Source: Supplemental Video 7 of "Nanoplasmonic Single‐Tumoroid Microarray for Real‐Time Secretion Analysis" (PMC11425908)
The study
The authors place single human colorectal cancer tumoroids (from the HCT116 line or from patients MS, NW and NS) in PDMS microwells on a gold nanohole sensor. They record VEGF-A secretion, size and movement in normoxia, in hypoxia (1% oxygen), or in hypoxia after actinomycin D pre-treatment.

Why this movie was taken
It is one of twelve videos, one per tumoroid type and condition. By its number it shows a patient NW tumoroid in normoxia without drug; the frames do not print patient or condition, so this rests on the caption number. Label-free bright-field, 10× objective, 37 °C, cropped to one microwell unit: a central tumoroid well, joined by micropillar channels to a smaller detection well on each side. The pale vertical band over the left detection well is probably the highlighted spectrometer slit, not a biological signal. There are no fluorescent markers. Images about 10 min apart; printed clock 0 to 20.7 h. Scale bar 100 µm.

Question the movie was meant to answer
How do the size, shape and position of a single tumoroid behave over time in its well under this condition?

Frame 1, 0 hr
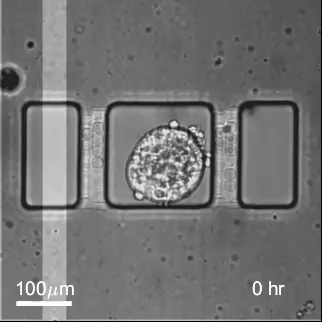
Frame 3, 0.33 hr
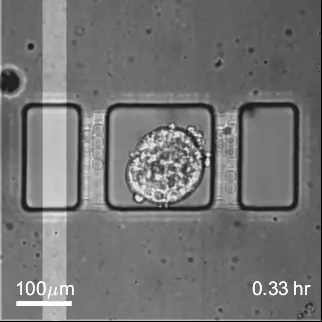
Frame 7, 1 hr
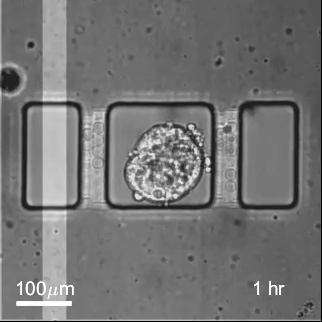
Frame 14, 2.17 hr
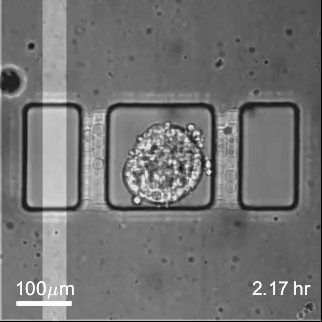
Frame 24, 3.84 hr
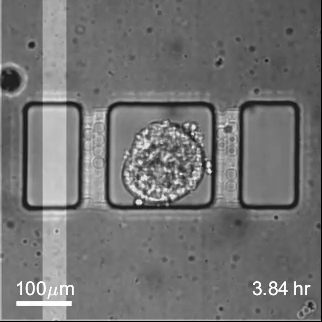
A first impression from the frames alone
The turn reverses, and in the second phase it runs opposite to rolling along the wall. Frames and notes: the interior turns about 4-5° counterclockwise in the first 4 h and about 15-18° clockwise from 5.5 to 14.7 h. The early turn, with its small drift toward the left detection well, matches rolling along the lower wall. In the second phase the outline still extends toward the left detection well, although clockwise rolling on that wall would carry the mass the other way. The lower-flank body slides left along the wall, so that contact slips. Inference: floor traction, a pinned contact at the channel wall, or collective cell crawling may drive the turn, rather than settling or passive rolling. Collective rotation is known in other epithelial clusters; a reversal with slip in a confined tumoroid is less expected.

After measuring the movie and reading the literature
Tumour ball turns while its base slides
In one movie, a patient-derived tumour ball in a small well turned about 18 degrees clockwise over ten hours, and for about the first half of that turn its base slid along the wall opposite to the way a rolling ball would travel; an earlier small turn the other way is not beyond chance.

What cannot be tested comes first: with no fixed tumoroids, beads, empty wells, inhibitors or 3D labels, the cause of the turn is open. And the reversal itself is weak. The first, counterclockwise, leg of about 4 degrees is not beyond chance (p = 0.07 and 0.22).

What is seen, in this one tumoroid, is a clockwise turn of about 18 degrees between 5.5 and 16 h. Three frame spacings agree, injected rotations come back to within about 2 degrees, and the well turns by less than 0.1 degree. The run exceeds a random-sign walk (p = 0.012 and 0.001). The core turns more than the outer ring, so the body shears as well as turns. One faint background disc gave a false rotation in chained fits, a limit of the method on low contrast.

The claim that this phase runs opposite to rolling is true in 1 of 4 phases. From 5.5 to 10 h, rolling predicts 6.6 px to the right; the centre hardly moves and the base slides 3.3 px left. The mismatch is -6.8 px, robust to the radius assumed, and survives a test over all windows (p = 0.008). From 10 to 16 h the centre moves right, as clockwise rolling predicts, and rolling is not excluded. The left edge stops advancing by about 10-11 h. Early motion is not pure rolling either, since the base already slid left.

I read this as a growing, adherent body that rocks about a low contact while its left base creeps along the wall, at about 55%. Step-by-step correlation of turn and shift (r = 0.69) fits rocking, but passive rocking would give it too. Abrupt jumps near 11.3 and 14.7 h and the repeatedly scanning stage keep passive jostling at about 25%.

Five other movies were measured. Two (S4, S9) have one-way turns beyond chance; three (S1, S8, S10) do not. None gives a supported reversal, and none shows slip against a verified wall contact. S9, a drug-treated two-lobed tumoroid, passes the slip number but is fusing and barely touches the lower wall until late.

All six main figures were viewed; only Figure 6 treats movement, as summed centroid displacement. Supplementary captions were read, their images could not be shown. Rotating gut organoids are already described (PMC6514079), as are rotating colon cancer colonies (PMC9943890). What is left as new is a brief slip against the turn in one tumoroid.

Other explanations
(1) Passive jostling, settling or relaxation of a sticky body: the motorised stage scans repeatedly (Figure 1) with a 10 min interval. For: in 3 of 5 other movies the turning is no more than a random-sign walk; sudden jumps. Against: 76-78% of steps share one sign from 5.5 to 16 h. About 25%; only fixed tumoroids could exclude it. (2) Coherent active spin with slip. For: same sense in all sectors. Against: slow, self-limiting, non-rigid, slip in 1 of 4 phases. About 8%. (3) Out-of-plane rolling or reshuffled mottling. For: NCC 0.66 at lag 6, fine contrast falls. Against: three lags and eight sectors agree. About 10%; needs 3D tracks. (4) Registration artefact: about 2%, given the well angle and injected turns. Pure rolling without slip is rejected for 5.5-10 h only.

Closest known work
Nearest, opened (passages): PMC6514079, chick intestinal organoids in Matrigel, where rotation was the most frequent movement. Same: gut epithelial body turning in time-lapse. Differs: gel, not tumour, no wall slip in the passages read. It cites Sebrell 2018 on rotating human gastric spheroids (not opened). PMC9943890, opened (passages): flat T84 colon cancer colonies rotate persistently in either direction; it cites work tying direction switches to cell division. Differs: 2D, no reversal. PMC10039078: abstract seen; opened, but my search words matched nothing. PMC5474845: not available. PMC13248798: search listing only. Left as new: a measured 4.5 h slip of the base against the turn, in one tumoroid.

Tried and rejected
Dropped after checking: my earlier statement that four other movies reverse, since 3 of 5 do not exceed a random-sign walk and none has two supported legs. First texture mask touched its box limits and was not used. First well-angle measure was wrong, jumping by up to 3.6 deg, and was replaced. Rim tracking in a check jumped inwards; a check still has outliers. Slip numbers in other movies assume a lower-wall contact that was not verified; S8 and S10 had 6 and 4 badly matched steps set to zero. Their apparent largest slips (S8 17.8 px, S10 12.9 px, S1 8.2, S4 5.4) are not beyond chance (p = 0.17-0.68).

